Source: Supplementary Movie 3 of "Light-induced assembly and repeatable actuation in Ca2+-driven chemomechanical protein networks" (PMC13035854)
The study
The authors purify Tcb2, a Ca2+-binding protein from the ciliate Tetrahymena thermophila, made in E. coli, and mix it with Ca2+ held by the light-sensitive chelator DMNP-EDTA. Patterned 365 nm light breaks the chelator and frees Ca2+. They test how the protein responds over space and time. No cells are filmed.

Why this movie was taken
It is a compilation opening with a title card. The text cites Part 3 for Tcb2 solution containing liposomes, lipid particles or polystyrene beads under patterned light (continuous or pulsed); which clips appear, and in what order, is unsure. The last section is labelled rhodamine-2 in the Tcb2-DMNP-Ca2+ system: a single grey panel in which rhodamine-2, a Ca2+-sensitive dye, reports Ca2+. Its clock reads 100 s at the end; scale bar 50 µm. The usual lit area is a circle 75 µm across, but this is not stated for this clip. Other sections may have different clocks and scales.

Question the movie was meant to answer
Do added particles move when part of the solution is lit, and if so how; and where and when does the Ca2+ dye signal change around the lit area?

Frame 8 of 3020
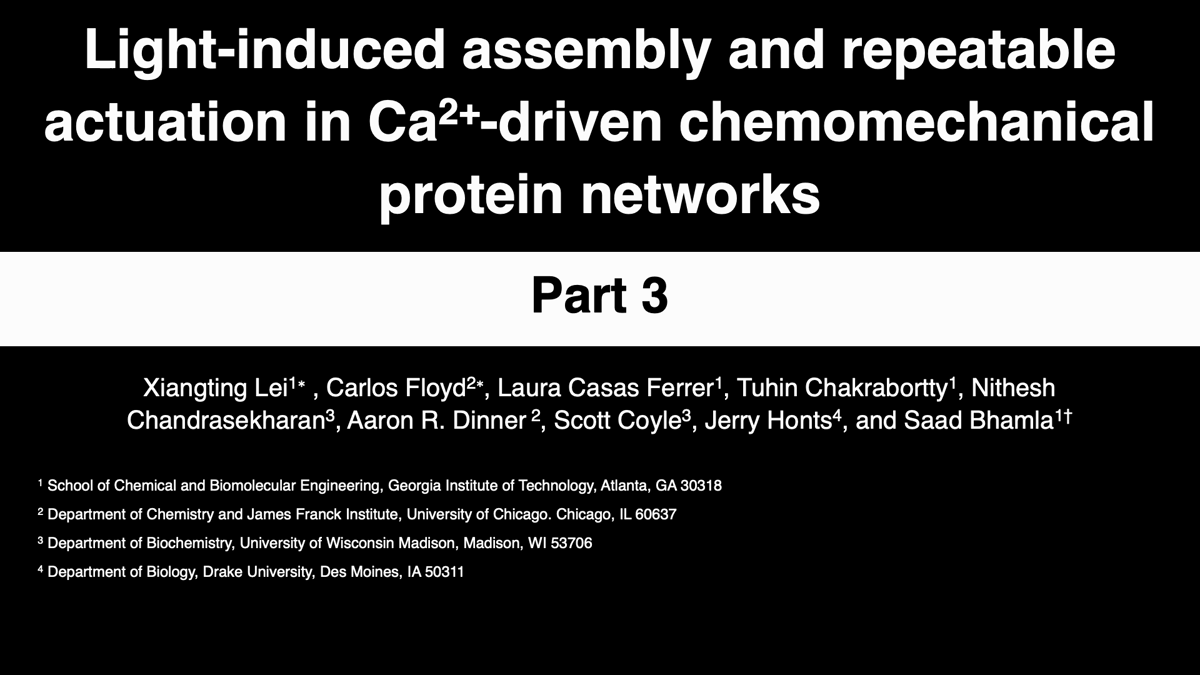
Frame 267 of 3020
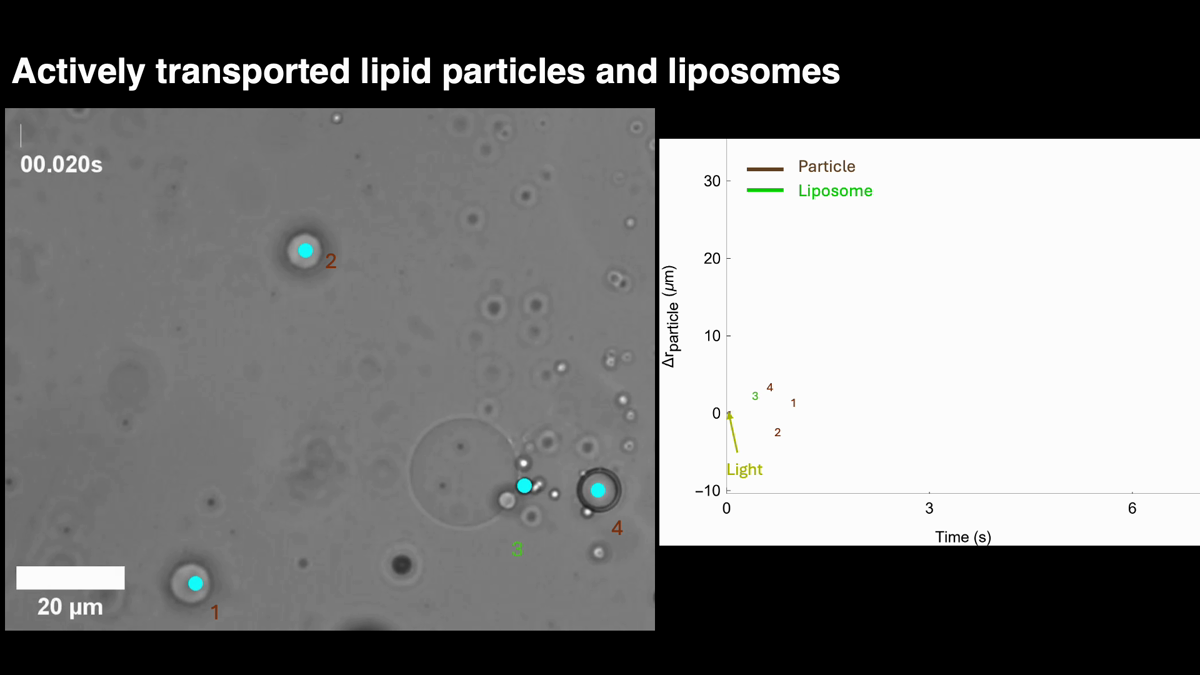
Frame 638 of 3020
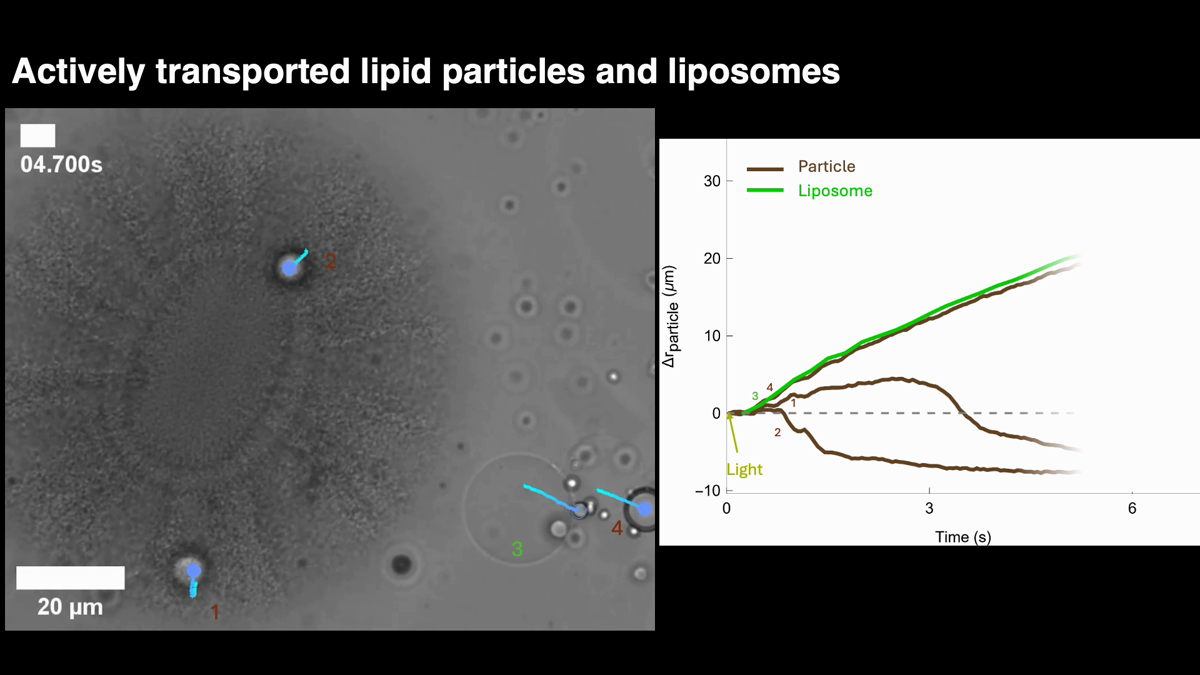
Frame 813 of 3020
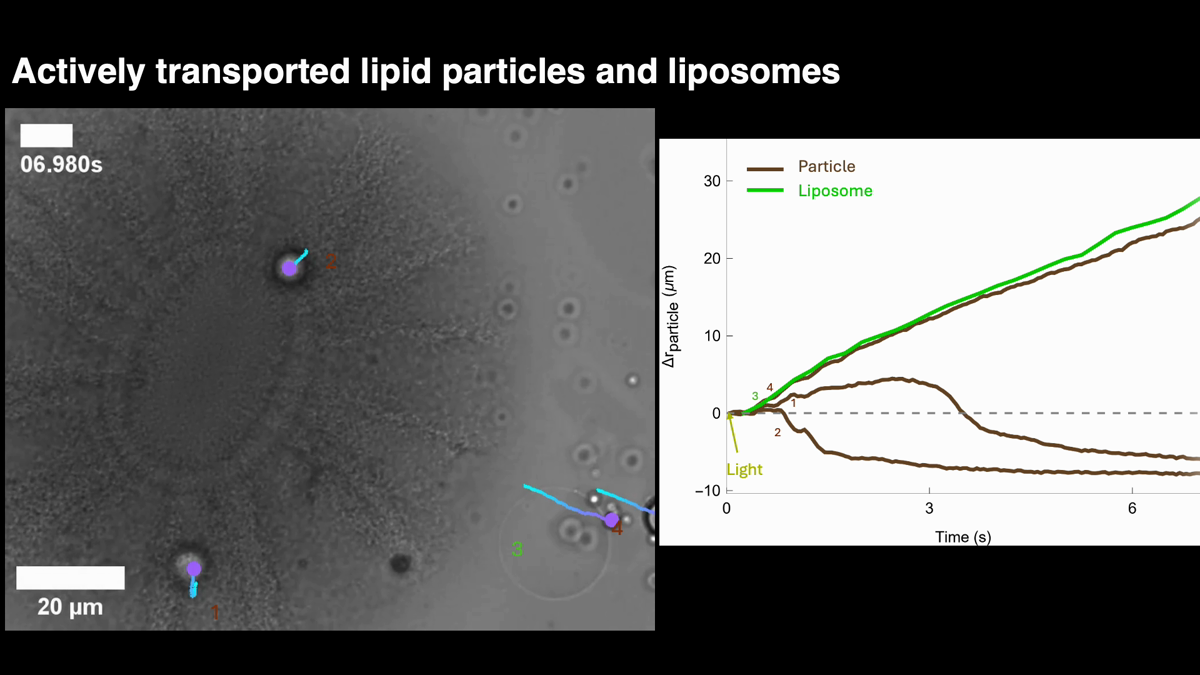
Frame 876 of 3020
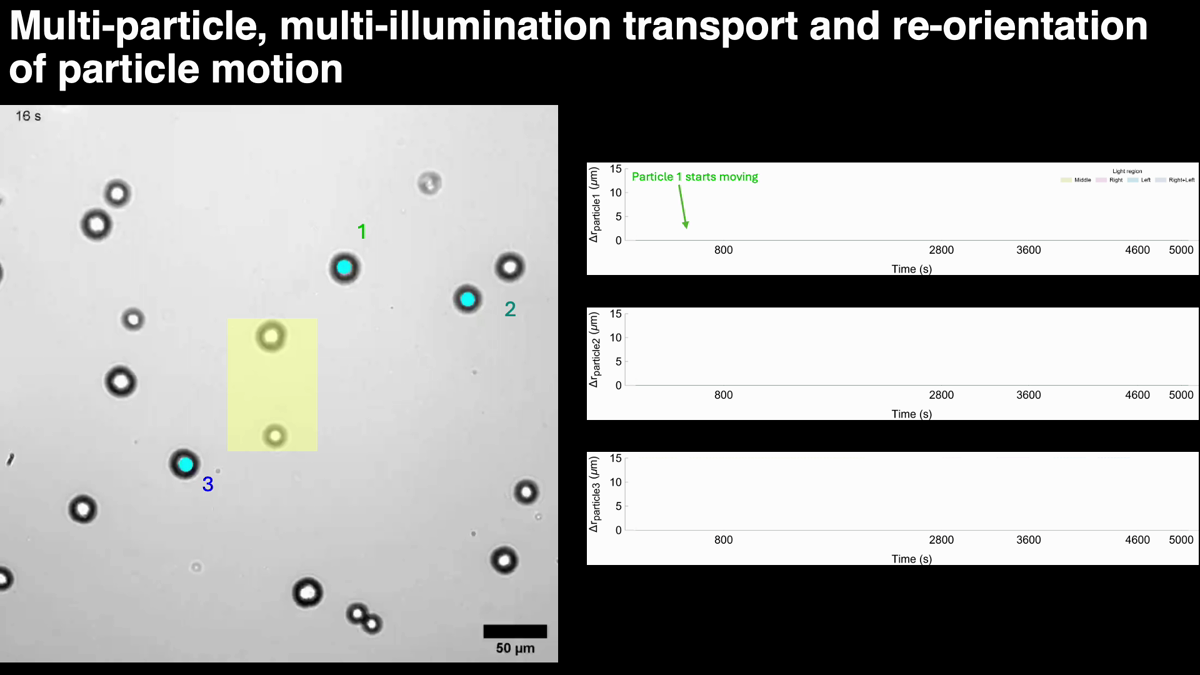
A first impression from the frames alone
Cargo is first pushed away, then pulled in when the Tcb2 front arrives. Seen: particle 1's signed trace rises to a few µm outward, turns at about 2.5-3 s as the front reaches it, crosses zero and ends inward. Particle 2, reached at about 0.8 s, goes inward almost directly. Liposome 3 and particle 4 move steadily outward from network onset, while the edge is still more than 20 µm away. Inference: a contracting gel expels solvent that pushes free cargo, and contact then couples cargo to the gel, so the same stimulus gives opposite transport depending on distance. Diffusiophoresis or osmotic flow in the gradient of Ca2+ and photolysis products could also give the early outward motion.

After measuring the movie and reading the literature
Particles pushed out first, then pulled in
In one clip, light that switches on a calcium-driven protein gel makes free particles up to about 70 µm away start drifting outward almost together, and some turn back as the gel nears; the source paper already reports the out-then-in motion but explains it by contact with the growing network.

Patterned light frees Ca2+, and Tcb2 assembles into a gel that grows outward while contracting inward. The reader saw lipid particle 1 go out, then in; particle 2 go in; liposome 3 and particle 4 go steadily out. Measurement confirms this in the one clip that shows it. By the movie's bar, particle 1 moves out about 2 µm, turns at 2.3-2.6 s and ends 2.3 µm inward; particle 2 goes 3.9 µm inward; liposome 3 goes 14.5 µm outward by 6.9 s. The plotted values are about twice as large, and Fig. 5b's bar disagrees again, so distances are uncertain but signs and timing are not.

This is already in the source paper: Fig. 5c, the text and Fig. S28 describe sequential push-pull by distance. Only mechanism differs. The authors invoke steric repulsion by the edge and by an invisible peripheral network; the reader proposed expelled solvent.

The deciding control, tracers without Tcb2, I did not find, so the cause is untested. Untracked specks give a partial test. All 27 selected mobile specks, 25-72 µm out but within one 64° sector, reach a quarter of their early displacement at 0.39-0.45 s, just after the network appears; stuck dust stays still. A weak distance trend exists (rho 0.40, about 25 ms over the range), finer than the 80 ms sampling. The first step falls roughly as 1/r. The authors' simulation builds its peripheral network over seconds. I infer liquid flow. What drives it is open: plain expulsion must balance gel inflow over depth, and wall-driven osmosis or convection are not excluded. In-focus specks travel farther than defocused ones by 6.9 s, but they barely differ at 0.8 s, so early depth structure is not shown.

Capture on contact is only partly right. Particles 1 and 2 turn near contact. But 8 of 19 long speck tracks turn with the visible edge 11.4±2.7 µm away, 1.7-2.5 s early in the five cases later reached; 11 do not turn. Something unseen, sparse network or return flow, acts first. An invisible network would favour the authors here.

Generality is weak. In the polystyrene clip bead 1 moves 10.4 µm toward the light, against Fig. 5e's caption, and outward motion is essentially absent. Movie 2's beads, also in Fig. S26, cannot resolve onset. Solvent driven out by a contracting gel is known in actomyosin. The observation is real but reported; the speck timing challenges the stated mechanism without replacing it.

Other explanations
1. Steric push by an invisible sparse peripheral network (authors' view), about 18% as initiator. For: DIC would miss it; it could explain specks turning 11 µm ahead of the visible edge. Against: their simulation (Fig. S29) has almost no bound Tcb2 at 0.2 s, grows over seconds and is flat in r beyond about 75 µm; the simulation is for a 75 µm circle, not this rectangle.

2. Diffusiophoresis or wall diffusio-osmosis in the photolysis gradient, about 15%. For: size-independent; wall-driven flow can reach beyond the gradient at once; the weak distance trend in onset (rho 0.40) leaves room for it; light-driven diffusio-osmosis is known (PMC5093767, abstract only). Against: local particle diffusiophoresis should spread over about 1 s across 60 µm (inference from established ion diffusion), versus about 0.06 s measured. Wall-driven flow is not excluded.

3. Photothermal or density-driven convection, about 10%. For: thick layer, late depth difference. Against: motion starts with the network rather than at clock zero; light-on timing is not independently verified.

4. Drift, focus or overlay error, <3%: dust is static.

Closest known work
PMC13035854 (opened, source): same particles, push-pull and distance dependence; differs in mechanism (steric) and does not report the untracked specks, their shared onset or their early turn.
PMC6018151 (opened), nearest independent paper: contracting actomyosin drives tracer beads radially outward, some still moving outside the gel. Same idea of solvent expulsion; differs in motor, protein and no later reversal in the passages read.
PMC12661445 (opened): light-released Ca2+ and Tcb2 network growth; no cargo transport in the passages read.
PMC5093767 (abstract only): light-driven diffusio-osmosis moves particles.
Left as new: only the shared onset and pre-contact turning of specks in this one clip.

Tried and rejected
An outermost-texture front detector jumped onto specks, replaced by a contiguous one. Integer-shift tracking of particles 1, 2, 4 stalled; replaced by dots and subpixel rims. End velocities in a check are invalid and unused. Raw trace readings in a check are about 2 µm high and some columns caught legend or labels. The absolute 0.2 µm onset (0.36-0.44 s) is biased toward late for slow specks, so the fractional test of a check replaces it. Movie 2 bead velocimetry was too coarse. Polystyrene tracking gave one large outward bead with poor match (0.65), not used. Drift rejected by static dust. A depth-dependent early flow, claimed in my first draft, is not supported at 0.8 s and is dropped.

